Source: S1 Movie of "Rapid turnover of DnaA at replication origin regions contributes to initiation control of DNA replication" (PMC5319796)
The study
The authors use photobleaching recovery and single-molecule tracking in live bacteria to examine how DnaA, the protein that starts DNA replication, behaves in the cell and how its regulators affect it.

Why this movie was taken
It is an example from single-molecule tracking of DnaA in live, exponentially growing Bacillus subtilis. The yellow fluorescent fusion YFP-DnaA is made at very low level from an extra gene copy (amyE locus, xylose promoter, 0.01% xylose), with normal DnaA also present; the strain is most likely ME15. Most fluorophores are bleached first so that single molecules can be seen. Single grey-scale panel: bright pixels are YFP signal over camera noise. The green lines are not explained in the caption; they are presumably cell outlines (two shown). Continuous 514 nm illumination, 41 ms per frame, 20 frames; played at 10 frames/s, slower than real time. Camera pixel 100 nm; no scale bar or clock visible.

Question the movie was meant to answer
Where is the signal of single YFP-DnaA molecules in each frame, and does its position change or stay the same over time?

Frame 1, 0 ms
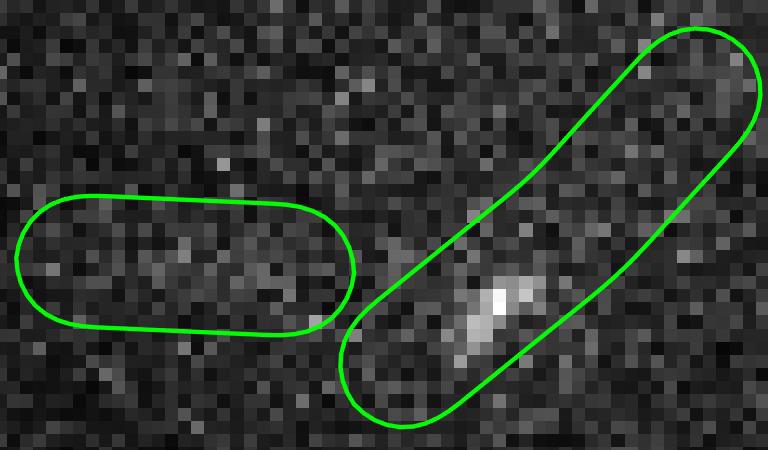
DnaA is the ATP-binding initiator of bacterial replication: it binds DnaA boxes, assembles on the origin (oriC) and opens the DNA so that the helicase can be loaded. It also binds boxes elsewhere on the chromosome and acts as a transcription factor. In *B. subtilis*, YabA restrains its activity at the origin; Soj inhibits as a monomer but promotes initiation as a dimer (PMC7614844); DnaD is needed for helicase loading, and whether it also limits DnaA assembly is debated (PMC6393240). The experiment asks how long a DnaA molecule stays put: a bound one should hold its position from one 41 ms exposure to the next, whereas a freely diffusing one should cross much of the cell or blur out. YFP-DnaA is a sparse tracer here, since unlabelled DnaA does most of the work unseen.

At the start, the longer cell (about 4 µm) contains one clear YFP-DnaA signal, inside the cytoplasm and about a third of the way from one pole, a plausible nucleoid position, though DNA is not labelled. The signal stretches roughly 0.7–0.8 µm, longer than one stationary molecule should appear. DnaA probably moved during the exposure, or two or more molecules lie close together; one frame cannot separate these. The shorter neighbour shows no distinct molecule, only a faint, spread-out glow above the surroundings, which could be autofluorescence or YFP-DnaA too fast or too far out of focus to form a spot.

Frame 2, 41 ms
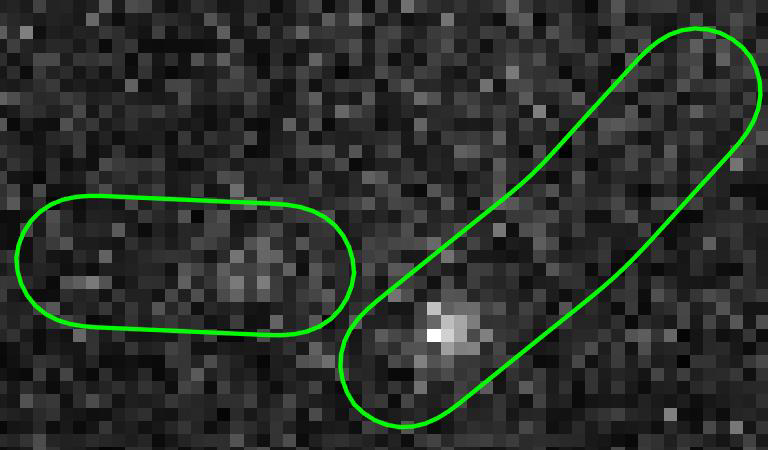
YFP-DnaA has moved within a single exposure. In the longer cell its signal now centres roughly 0.3–0.4 µm closer to the near pole. A molecule held on a DnaA box should barely shift in 41 ms, because in other bacterial work chromosomal loci move only tens of nanometres on this timescale. If this is the same molecule, the step implies roughly 0.8 µm²/s. That is only a one-step estimate, but it suits a protein diffusing through the nucleoid, probably with brief DNA contacts, better than one stably bound.

The signal is also more compact than before, so DnaA may have moved less during this exposure. Alternatively, one of two neighbouring molecules bleached or blinked off; the frames cannot exclude this.

In the shorter cell, a faint, broad patch now stands slightly above noise off-centre. It could be a fast-moving or out-of-focus YFP-DnaA, but needs to recur before it counts.

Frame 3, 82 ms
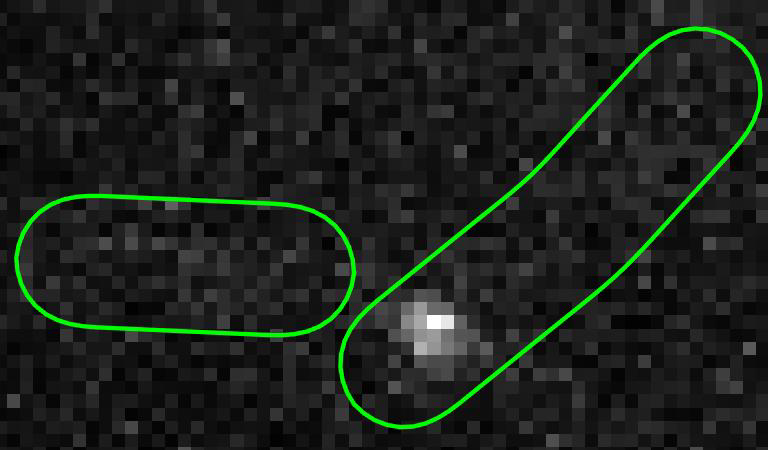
YFP-DnaA in the longer cell has almost stopped travelling: its signal has moved only about 0.12 µm in one exposure, a little more than the 0.02–0.07 µm jitter of the immobile YFP-DnaA shown in another movie of this study. If this is one molecule, the pause after the previous step of almost 0.4 µm suggests that it has met DNA and is being held briefly, by a DnaA box or by nonspecific contact. Chance is a real alternative: a molecule diffusing at the earlier estimate of 0.8 µm²/s would make so short a step roughly once in ten.

The signal is compact, about 0.4 by 0.3 µm, the size an immobile YFP-DnaA has under this imaging, and it is the strongest so far relative to noise. Both fit a molecule that hardly moved while being imaged, although two nearby molecules would also add brightness. One such exposure cannot show binding.

In the shorter cell, the faint patch has not recurred at the same place. It may have been noise, or a YFP-DnaA that bleached, blinked or moved away, so it gives no evidence of binding.

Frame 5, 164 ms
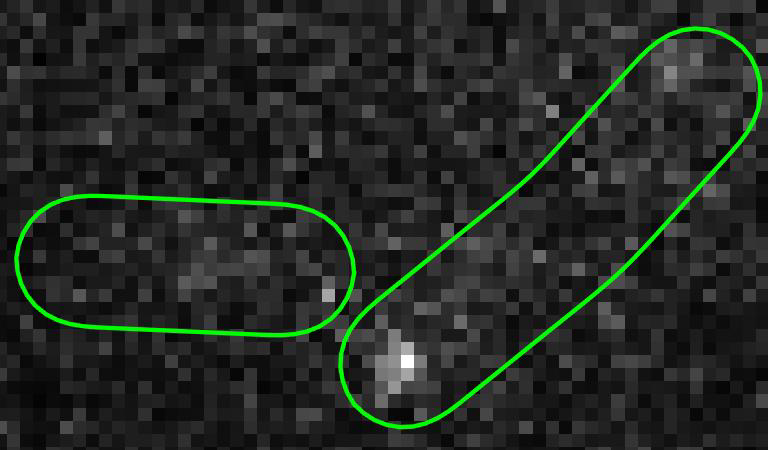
YFP-DnaA is on the move again, so any hold on DNA at 82 ms was brief, lasting roughly 0.1 s at most. In the longer cell its signal shifts about 0.3 µm obliquely by 123 ms, both poleward and toward the cell edge. By 164 ms it moves another 0.3 µm, mainly back across the cell to the midline and slightly poleward, ending at the base of the polar cap. The change of direction suits random diffusion. If this is one molecule, each step implies about 0.5–0.6 µm²/s, below the first estimate and far faster than chromosomal loci move. Repeated short DNA contacts could still be slowing it.

The signal becomes more compact by 164 ms and weaker in total, so loss of a second, nearby fluorophore remains possible. DNA is often sparse near the pole, but without a label we cannot say whether DnaA has left the nucleoid.

A second YFP-DnaA has probably appeared near the far pole at 164 ms, beside the cell edge. It is weaker than the near-pole signal but well above noise and about 0.3 µm across, as one fluorophore should be. The two are some 3 µm apart in the same exposure, too far to be one molecule. The shorter cell shows only its faint glow and a lone bright pixel, probably noise.

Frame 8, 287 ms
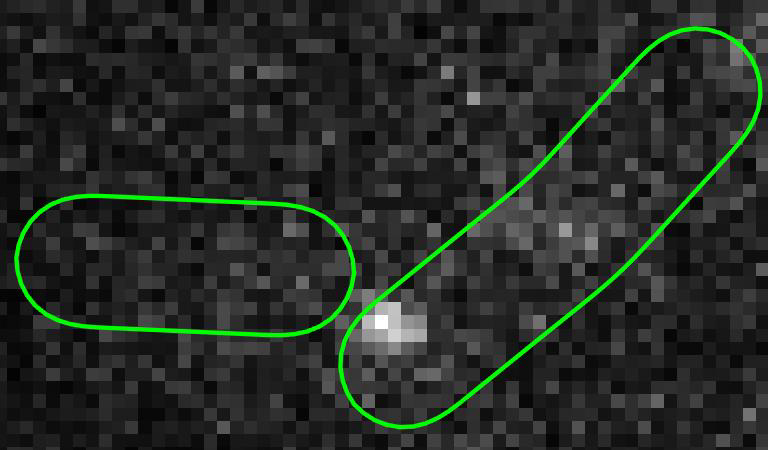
Two YFP-DnaA molecules are active at once in the longer cell, and they move differently. The near-pole DnaA pauses: its centre stays put, within localisation error, to 205 ms, which an immobile molecule would also do. It then moves about 0.25 µm across to the cell edge and about 0.1 µm along it. Its net shift of 0.3 µm in 123 ms implies about 0.2 µm²/s, below the earlier estimates. Brief DNA contacts or confinement by the envelope could explain this; lasting binding does not. Its signal weakens at 205 ms, then strengthens, so refocusing or less motion blur explains that better than bleaching alone.

The far-pole signal recurs at 205 ms, stronger, tighter and about 0.2 µm farther toward the pole, as a slowly moving DnaA would. At 246 ms that pole is empty and signal appears near mid-cell, 1.9 µm away. One molecule would need about 20 µm²/s, implausibly fast for a protein this size, so blinking or a different molecule is likelier. By 287 ms the mid-cell signal has become a haze about 1 µm long, suggesting rapid diffusion or defocus. The shorter cell still shows no convincing molecule.

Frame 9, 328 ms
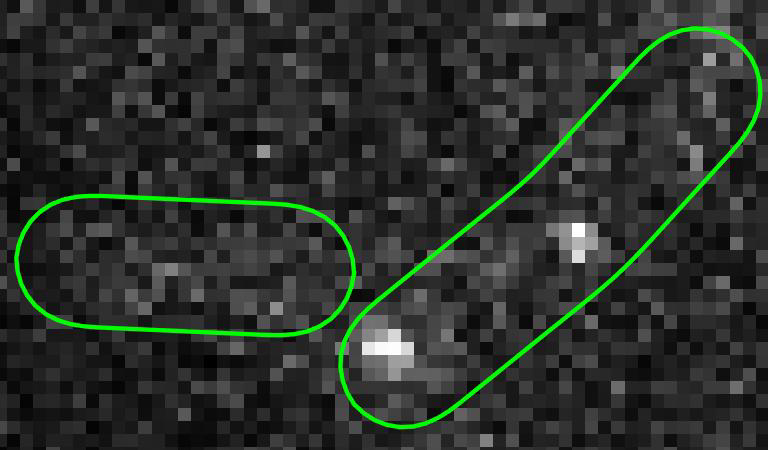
The mid-cell YFP-DnaA has probably slowed, while the near-pole DnaA, 1.7 µm away, keeps shifting. The mid-cell signal tightens from a diffuse haze to about 0.3 µm, close to what one nearly stationary YFP should give, and lies within roughly 0.1–0.2 µm of the haze's uncertain centre. It may have caught on DNA, through a DnaA box or nonspecifically. Return to focus, or another molecule leaving a dark state, would look similar, so binding requires it to hold this position in later exposures.

The near-pole DnaA shifts about 0.17 µm poleward and away from the cell edge. This one step implies about 0.2 µm²/s, in line with its recent slower motion. Its signal is as compact as an immobile molecule's, so it hardly moved while being imaged, yet the step is more than twice the localisation jitter. Slow wandering, perhaps through repeated DNA contacts in the polar region, suits it better than firm binding.

A very faint haze also lies between the two, about 0.6 µm from the mid-cell spot, and a weak signal has returned at the far pole; either could be a further YFP-DnaA. The shorter cell still shows no convincing one.

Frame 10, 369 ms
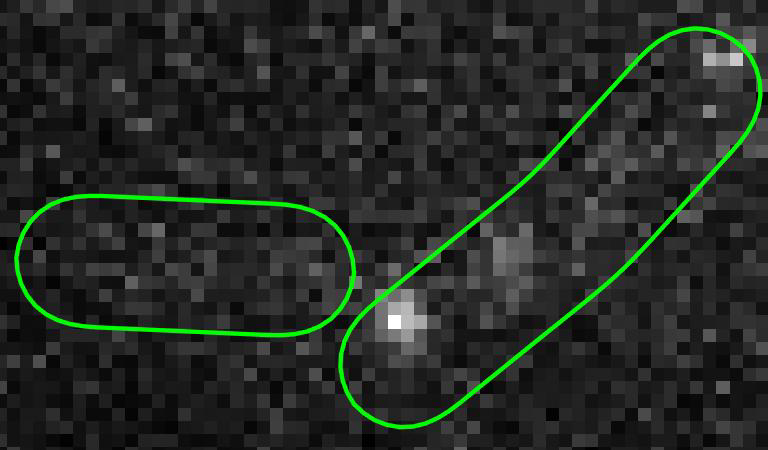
The mid-cell YFP-DnaA has not stayed put, so the possible DNA binding at 328 ms is not supported as lasting. Its compact spot is gone, and a haze about 0.5 µm long now lies roughly 0.55 µm closer to the near pole. If this is the same molecule, the step implies about 1.8 µm²/s, and the spread suggests it kept moving during the exposure. A brief DNA contact followed by release would fit. But the haze sits only about 0.1 µm from the very faint one seen at 328 ms, so it may be a different DnaA, with the mid-cell fluorophore bleached or blinked off.

The near-pole DnaA reverses direction, moving about 0.25 µm away from the pole and toward the cell edge (roughly 0.35 µm²/s). Its signal stays compact, so it remains mobile but slower, perhaps through repeated DNA contacts or confinement.

A clear signal also stands at the far pole against the envelope, stronger than the haze and about 2.3 µm from it. With the haze and the near-pole spot this makes three separate YFP-DnaA signals in one exposure, so at least three molecules are probably active in this cell. The shorter cell still shows none convincingly.

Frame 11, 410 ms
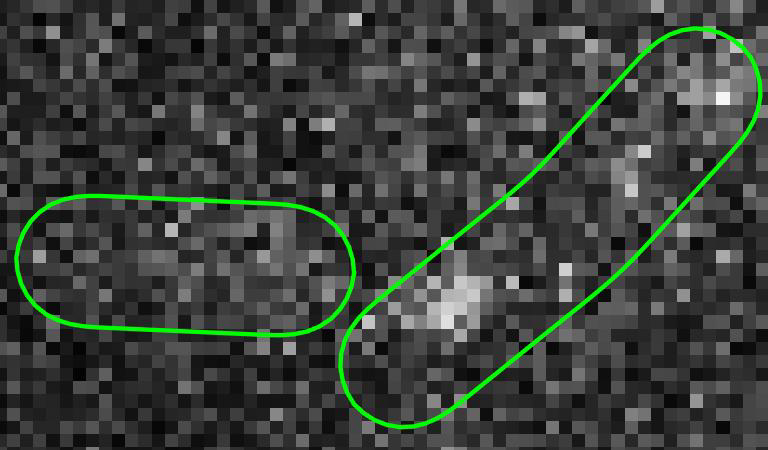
The near-pole YFP-DnaA seems to have lost its hold: its compact site beside the cell edge is empty, and a broad signal about 0.5–0.6 µm across now lies about 0.4 µm toward mid-cell. If this is the same molecule, the step implies about 1 µm²/s, so its slower motion since 164 ms was probably temporary, as expected if brief DNA contacts alternate with freer diffusion. The spread suggests that DnaA kept moving during the exposure; noise looks brighter in this frame from display rescaling, and relative to that noise the signal's peak is weaker too.

Identity is now uncertain. The mid-cell haze has also vanished, and this patch could be that DnaA after a step of 0.5–0.6 µm (about 1.7–2 µm²/s), with the near-pole fluorophore bleached, or both molecules overlapping.

The far-pole signal recurs, shifted about 0.3 µm away from the tip (about 0.5 µm²/s), which strengthens the case for another mobile YFP-DnaA there. A faint signal 0.9 µm from it, toward mid-cell, needs to recur. The shorter cell shows no convincing molecule.

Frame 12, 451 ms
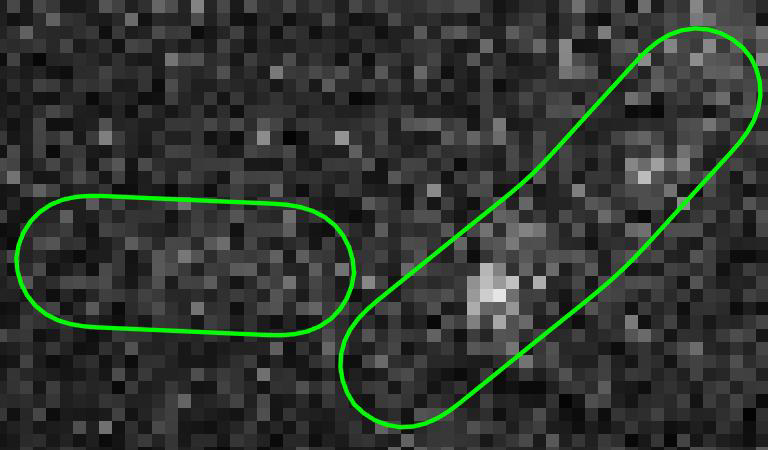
The brighter YFP-DnaA keeps travelling away from the near pole: its signal moves about 0.3 µm farther toward mid-cell. If this is one molecule, the step implies roughly 0.6 µm²/s, back in the range of the first estimates. It now lies again about a third of the way along the cell, so its excursion to the pole looks like random wandering rather than directed transport or capture there. The signal has tightened to about 0.35 µm, so DnaA probably moved less during this exposure. Whether DNA is holding it depends on the next position.

The faint signal toward the far pole has recurred, slightly stronger and about 0.2 µm away, so it now probably counts as another YFP-DnaA. That is farther than an immobile molecule's jitter, although a molecule diffusing at 0.8 µm²/s would step so little only about one time in four, so slow motion or brief DNA contact is possible. The far-pole signal has faded into weak haze, through bleaching, blinking or defocus. The shorter cell still shows no convincing molecule.

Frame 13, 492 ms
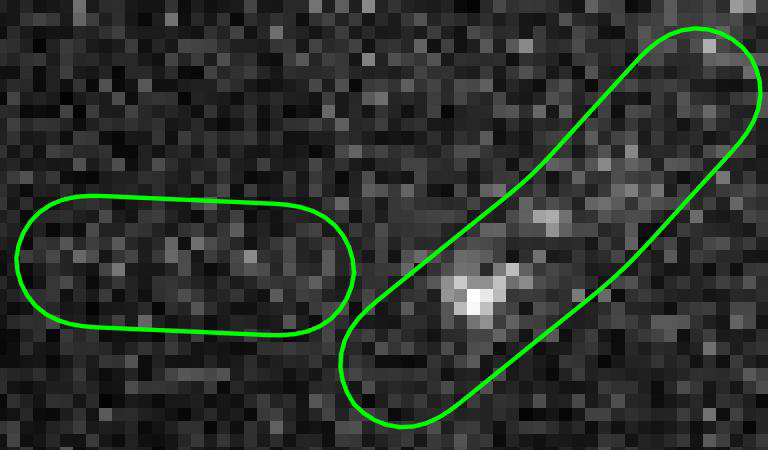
The brighter YFP-DnaA has nearly paused about a third of the way along the longer cell: its signal shifts only about 0.1 µm, back toward the near pole and cell edge, close to the localisation error. It may have met DNA, at a DnaA box or nonspecifically, but free diffusion at 0.8 µm²/s would give so short a step roughly once in ten. The signal is brighter, yet slightly broader than before, with a tail toward mid-cell, so a second molecule nearby or some movement during the exposure is as likely as a firmer hold.

The fainter DnaA toward the far pole was probably not held: its small peak has given way to a weak haze about 0.6–0.7 µm across, consistent with faster diffusion or defocus. A small signal also appears near mid-cell, about 0.9 µm from that peak. One molecule covering this gap would need about 4–5 µm²/s, so another DnaA is likelier if it recurs. The shorter cell shows no convincing molecule.

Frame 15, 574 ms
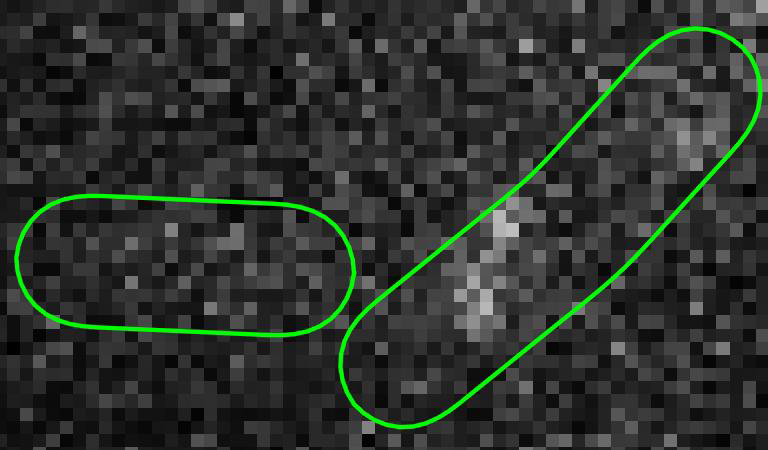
One YFP-DnaA in the longer cell may be briefly retained a third of the way along it, while another keeps diffusing. Signal remains within about 0.1 µm of the 492 ms site through 533 ms, and part of it is still there at 574 ms. At 0.8 µm²/s, two steps that short would be rare (under about 1 in 100), so slower motion with DNA contacts is plausible. Firm binding is not: the signal dims and broadens to about 0.5 µm, then becomes a two-lobed streak about 1 µm long reaching the cell edge. This could be one DnaA moving during the exposure, or a retained molecule with a second 0.6 µm away. The earlier mid-cell signal, absent at 533 ms, might be that second molecule.

Toward the far pole, the haze becomes a clearer signal, shifting poleward by roughly 0.3 and then 0.35 µm. If it is one DnaA, that implies about 0.5–0.7 µm²/s, typical of the mobile population here. The shorter cell still shows no convincing molecule.

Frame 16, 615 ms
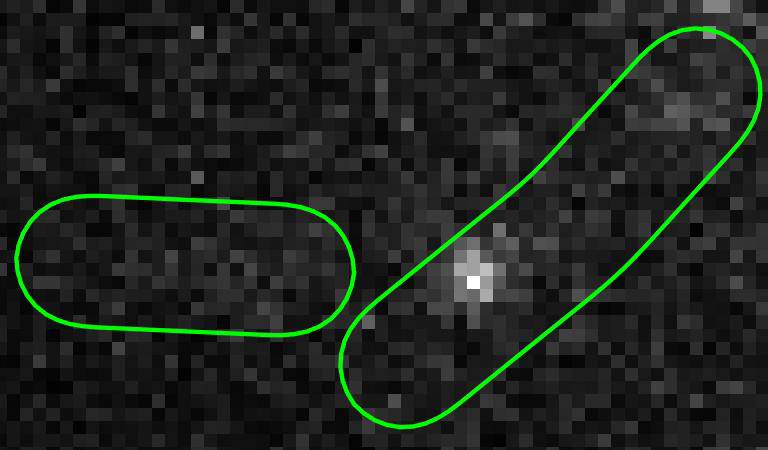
YFP-DnaA about a third of the way along the longer cell has become much less mobile for at least this exposure. The 1 µm streak collapses into one compact signal, roughly 0.3–0.4 µm across with the sharpest peak for some time, as expected if DnaA hardly moved while being imaged. A short hold on DNA, at a DnaA box or nonspecifically, is plausible, but one position cannot show it.

The new signal lies between the former lobes, about 0.2 µm from the one farther from the cell edge and 0.45 µm from the other. One DnaA could have swept along the streak and then slowed. Alternatively, one of two molecules bleached, or both now overlap, which would also raise the peak.

Toward the far pole, DnaA's weaker, broader signal shifts about 0.2–0.25 µm across the cell (about 0.3 µm²/s), so that molecule probably remains mobile or is out of focus. The shorter cell shows no convincing molecule.

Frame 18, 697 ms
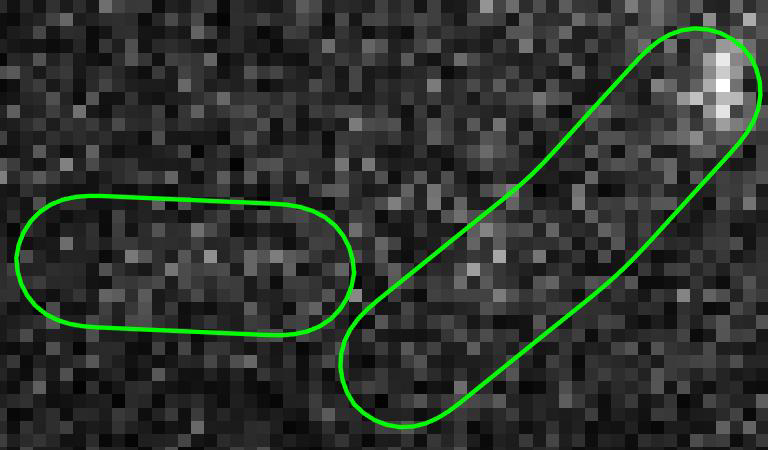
The less mobile phase of YFP-DnaA a third of the way along the longer cell did not visibly last: its compact 615 ms signal becomes a haze roughly 0.5 by 0.9 µm at 656 ms, still centred within about 0.1–0.2 µm, then little more than weak specks. Release from DNA followed by faster local diffusion would fit the haze. The cell's summed signal also drops by about a third at 656 ms, roughly one bright molecule's worth, so bleaching, blinking or defocus probably contributed, and the end of any DNA contact was not necessarily what we saw.

At the far pole, YFP-DnaA goes from haze to a clear signal about 0.5 µm long inside the polar cap. It lies about 0.35–0.4 µm from its 615 ms position, implying roughly 0.4 µm²/s if it is one molecule; slowing or return to focus probably made it distinct, although another fluorophore may have recovered. It is unlikely to be the former bright DnaA, since 2.4 µm in 82 ms would require about 17 µm²/s. Its elongation argues against a single molecule fixed throughout the exposure. The shorter cell shows no convincing molecule.

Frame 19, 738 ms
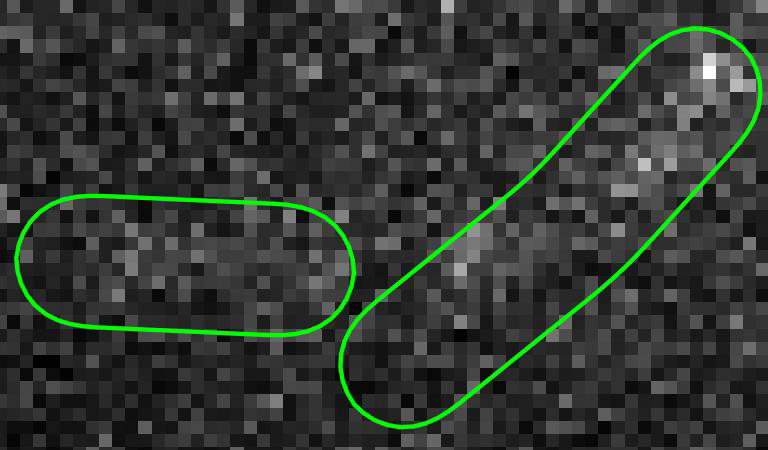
The polar YFP-DnaA has nearly stopped, for one interval at least. Its brightest signal remains in the polar cap of the longer cell, only about 0.1 µm from its 697 ms position, and the elongated signal has shortened to a compact peak about 0.3 µm across, with a weaker patch 0.25–0.3 µm away beside the envelope. A compact peak and one short step fit slow motion, brief DNA contact or confinement by the cap. The weaker patch could be the same DnaA caught moving, or another one, and a single interval cannot establish binding.

A new faint haze trails from the cap about 1 µm toward mid-cell. If one DnaA swept this far in 41 ms, it would need roughly 6 µm²/s, well above most earlier steps, so a second, fast-moving or defocused molecule is likelier, though the haze has not yet recurred.

At the former bright site, only a weak signal remains near the cell edge, perhaps a defocused DnaA. The shorter cell has faint, scattered signal but no convincing molecule.

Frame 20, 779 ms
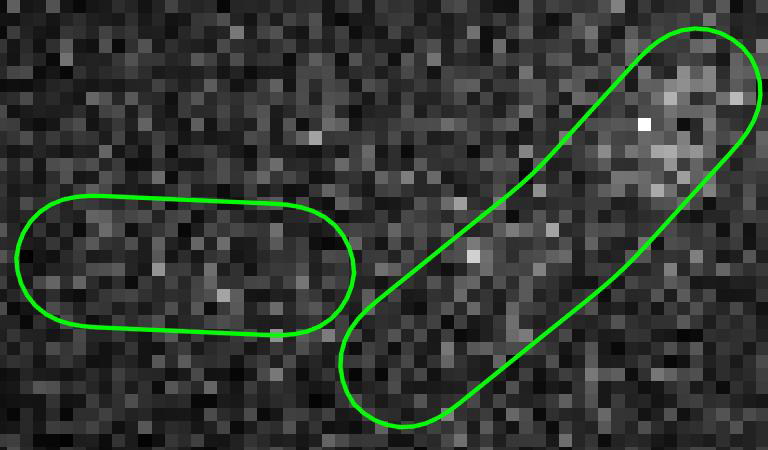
YFP-DnaA has left its site in the polar cap, so the hold suggested at 697-738 ms was at most brief. The small polar peak is gone, and a broad haze, roughly 0.9 µm long and 0.6-0.7 µm wide, now fills much of the cell's width just inside the cap. If the polar molecule produced it, its centre moved about 0.6 µm (roughly 2 µm²/s), faster than most earlier steps, and the spread suggests that DnaA kept moving during the exposure.

The haze also overlaps the faint trail seen at 738 ms, with its centre only about 0.3 µm away. That recurrence makes the trail more likely to be a real, mobile or defocused DnaA, with the polar fluorophore bleached, blinked off or mixed into it. The brightest point in the haze is one isolated pixel, narrower than a YFP image should be, so it is not evidence of a bound molecule.

Elsewhere, neither the former bright site nor the shorter cell shows a convincing molecule.

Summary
DnaA must find its boxes at oriC and elsewhere by diffusion, and its regulators limit how it acts there. Here sparse YFP-DnaA molecules report that search while native DnaA remains unseen. In the longer cell, the main signal began a third of the way along (0 ms), stepped about 0.4 µm, nearly paused at 82 ms, then reached the near-pole region by 164 ms. It moved more slowly there until 369 ms, then went back toward mid-cell by 451 ms. From 451 to 615 ms some signal stayed close to one site, with an intervening streak, before spreading (656 ms) and fading (697 ms). Other molecules appeared at the far pole (from 164 ms) and near mid-cell (from 246 ms); a later polar signal nearly paused at 738 ms and gave way to broad haze by 779 ms. Most steps, if identities are right, imply roughly 0.2–1 µm²/s. Several *E. coli* DNA-binding proteins searching for targets diffuse at 0.33–1.2 µm²/s, slowed by frequent short nonspecific contacts, while bound ones move at about 0.04 µm²/s (PMC8022225). A similar search is probable here, but neither DNA nor binding is visible. The shorter cell showed only a faint glow, never a convincing molecule.

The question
The movie answers this partly. Distinct YFP-DnaA signals appear only in the longer cell: mainly a third of the way along it and near one pole, but also near mid-cell and, on and off from 164 ms, at the far pole. Position changes: the main signal at 287 ms lies about 0.8 µm from where it began, and by 615 ms it is only about 0.3 µm from that start. Position is nearly unchanged only over short intervals (41–82, 164–205, 451–533 and 697–738 ms), and no molecule stays fixed throughout. By contrast, the study's example of an immobile YFP-DnaA stays within about 0.1 µm for nine to ten exposures. Compact signals (82, 287, 615 ms) are no wider than that immobile one and suggest slower molecules; hazes (410, 779 ms) suggest faster or defocused ones. Overlap, blinking and bleaching make identities uncertain, so one movie cannot give bound fractions or residence times.

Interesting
1. DnaA may alternate between slow and fast motion. Slower near-pole movement (164–369 ms) precedes a larger step (410 ms), which could reflect more time spent in nonspecific DNA contacts. Confidence is low to moderate, since chance and molecule swaps could mimic it. Many tracks from wild-type and DNA-binding-defective YFP-DnaA, analysed for state switching, would test it.

2. DnaA enters both polar regions without lasting retention. It may explore space outside the nucleoid, or the nucleoid may extend there. I am fairly sure of the location, unsure of its meaning. Imaging a nucleoid label and a tagged origin alongside DnaA would distinguish these.

3. The longer cell shows two signals at once by 164 ms and three at 369 ms, the shorter none. Uneven xylose-promoter expression, incomplete bleaching or a larger cell volume could explain this; the shorter cell's faint glow could also hide fast or defocused molecules, or be autofluorescence. Confidence in any cause is low with two cells. Counting molecules before and after bleaching across many cells, against cell length, and imaging cells without YFP, would test it.

